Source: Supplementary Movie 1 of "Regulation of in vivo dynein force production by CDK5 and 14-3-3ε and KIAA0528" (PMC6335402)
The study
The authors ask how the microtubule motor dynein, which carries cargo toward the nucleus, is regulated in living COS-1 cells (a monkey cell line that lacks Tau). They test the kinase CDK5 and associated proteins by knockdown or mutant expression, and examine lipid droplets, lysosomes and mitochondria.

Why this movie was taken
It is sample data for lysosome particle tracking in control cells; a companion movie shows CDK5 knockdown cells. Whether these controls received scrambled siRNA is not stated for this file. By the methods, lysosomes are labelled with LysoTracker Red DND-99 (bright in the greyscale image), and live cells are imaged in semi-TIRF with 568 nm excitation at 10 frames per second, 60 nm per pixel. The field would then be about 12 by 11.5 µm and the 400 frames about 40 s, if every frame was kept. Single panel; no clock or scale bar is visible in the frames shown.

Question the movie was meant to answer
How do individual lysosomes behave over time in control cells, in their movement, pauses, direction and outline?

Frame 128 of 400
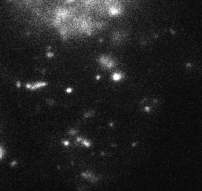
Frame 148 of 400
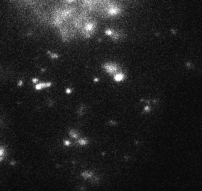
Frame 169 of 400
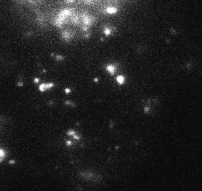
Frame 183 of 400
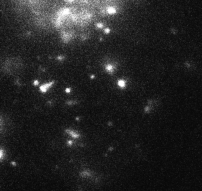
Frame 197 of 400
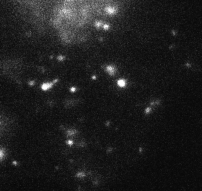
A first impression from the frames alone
Bulk of a lysosome seems to flow from the rear to the front along its own extension. Frames: the elongated body keeps its thin end on the same side for several seconds (148-217), while the thick end stays behind. It evens into a rod by 229. At 236-240 the thick part is at the front and a small bead trails. Inference: a motor-held tubule tip may let lumen and membrane empty forward through a neck, an inchworm-like way of moving a large organelle. A large lysosome sliding past a small one remains a real alternative, and the later train-like travel with two lobes fits two organelles.

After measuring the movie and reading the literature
Lysosome end-swap real; one body or several unclear
One bright elongated lysosome-like object really does shift its thick end from back to front within about a second at nearly constant brightness, but this movie cannot show whether one organelle emptied forward or several small touching lysosomes rearranged, which I think is somewhat more likely.

The test that would settle this, a membrane marker with a lumen marker at super-resolution, cannot be run here, and the best substitute did not decide the mechanism. What follows concerns one event in one object.

The end-swap is seen. A bright wedge moves right with its thin end leading and its light weighted to the rear. This weighting passes through zero at frame 231 and is reversed by 235. The total varies by about 3% over frames 226-245, and the rear half loses what the front half gains. There is no splice or repeated frame. It is 1 of 15 tracks in this movie and 0 of 9 in the knockdown movie, which has few elongated objects.

The cause is untested. I lean to several small lysosomes in contact. Separate spots occupy the same place before the wedge exists, and another splits off around 141-150. When the bulk goes forward at 232-234 it leaves a bead that has the size and roughly the brightness of the one solitary lysosome beside it, 3,860 against 4,342 units. Three bodies of fixed brightness fit about as well as two freely changing lobes in 28 of 32 frames. Two bodies of fixed brightness fail, because the minor share falls from about 0.40 to 0.20, so the first reader's condition for refuting flow was not met.

Several measurements count against this reading. Local light nearly doubles as the wedge forms, so it is not just the sum of the earlier spots. Three of the four poorly fitted frames fall within the shift, and the bead dims by 14%. No body could be followed through the overlap. With settings tuned on other frames, sliding fits the 12 held-out frames better overall (10,198 against 10,890), but flow had already lost on the tuning frames, and the two tie or favour flow at 225-229, when the hump is broad. The bead's site was dark until the structure came, and it later moves on with the rest. Contact, tethering, a shared track or a membrane neck would all do this.

I therefore put a composite at about 60% and flow at 27%. The paper scores elongation as tug-of-war deformation and, in the figures I viewed, shows no end-swap. The nearest paper I opened shows tethered or pore-linked hourglass organelles in fixed mutant cells. What remains new is a single live example whose cause is open. A side point, also inferred, is that touching lysosomes may be scored as stretched ones.

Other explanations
Flow of contents and membrane through a neck in one organelle, about 27%. For: near-constant total; matched loss and gain; fitted rear share falls gradually, 0.65 to 0.20 over 223-234; the bead arrived with the structure (its site was dark until about frame 184) and later moves on with it. Against: separate puncta earlier; lysosome-like bead; with globals tuned on 8 other frames, held-out chi-square over 12 frames is 10,198 for sliding, 10,890 for flow with a neck and 10,943 without, on 7,716 pixels. That margin is not diagnostic: flow also lost on the training frames (7,482 against 6,549), by more per frame, so its lobe shape may be at fault; the two tie at 225-229. One simulated form of flow made the three-body model misfit more than the data do.
Two rigid lysosomes, large sliding past small, about 5%. Against: the minor share goes from about 0.40 to 0.20, so two constant brightnesses fail.
One rigid body tilting or changing depth, about 7%. For: long axis swings from 37 to 10 degrees over 230-237; brightness had risen earlier. Against: total steady within 3% and bead fixed in place as the bulk moves.
Artefact, about 1%.

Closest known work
Nearest opened: PMC8186482 (by passages). By electron microscopy, hourglass late endocytic organelles joined by small pores, and tethered organelles, in HeLa cells lacking VAMP7 and VAMP8; small pores are offered as an explanation of kiss-and-run in unmanipulated cells. Same: attached late endocytic bodies with or without a lumen link. Differs: fixed, mutant cells; no motion. Left as new here: one live end-swap with near-constant total light in a control cell, cause unknown.
PMC6335402 (opened, source): same movie; elongation only.
PMC12459091 (opened by passages): opposing motor adaptors extend and retract tubules on damaged lysosomes; no body moving along its own extension in what I read.
PMC5482975 (opened by passages): endolysosomes passing microtubule intersections, deformation minor; no multi-lobed object.
PMC4637876 (opened by passages): dynamic liposome-induced tubules; different object.
PMC3908945 (opened by passages): motion against diameter; no shape dynamics.
PMC5379943 (not opened, search text only): clustering and fusion of late endosomes and lysosomes.

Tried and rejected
Two-lobe fit as a flow curve: lobe identity jumps between frames while the lobes overlap. Simulation: in sliding data too, the free two-lobe fit does about as well as the true model, so a good two-lobe fit is no evidence of flow. Held-out sliding against flow: undecided, and the neck fraction fitted as 0 in 11 of 12 frames. Focus change as the cause of formation: relative sharpness stays at 0.21-0.28 while light doubles, so simple refocusing is not supported, but entry of new material is not excluded. Parked-lysosome flux: first fit diverged, redone with bounds. Bead as a pre-parked lysosome: its site was dark before. Lobe tracking after frame 284 failed.

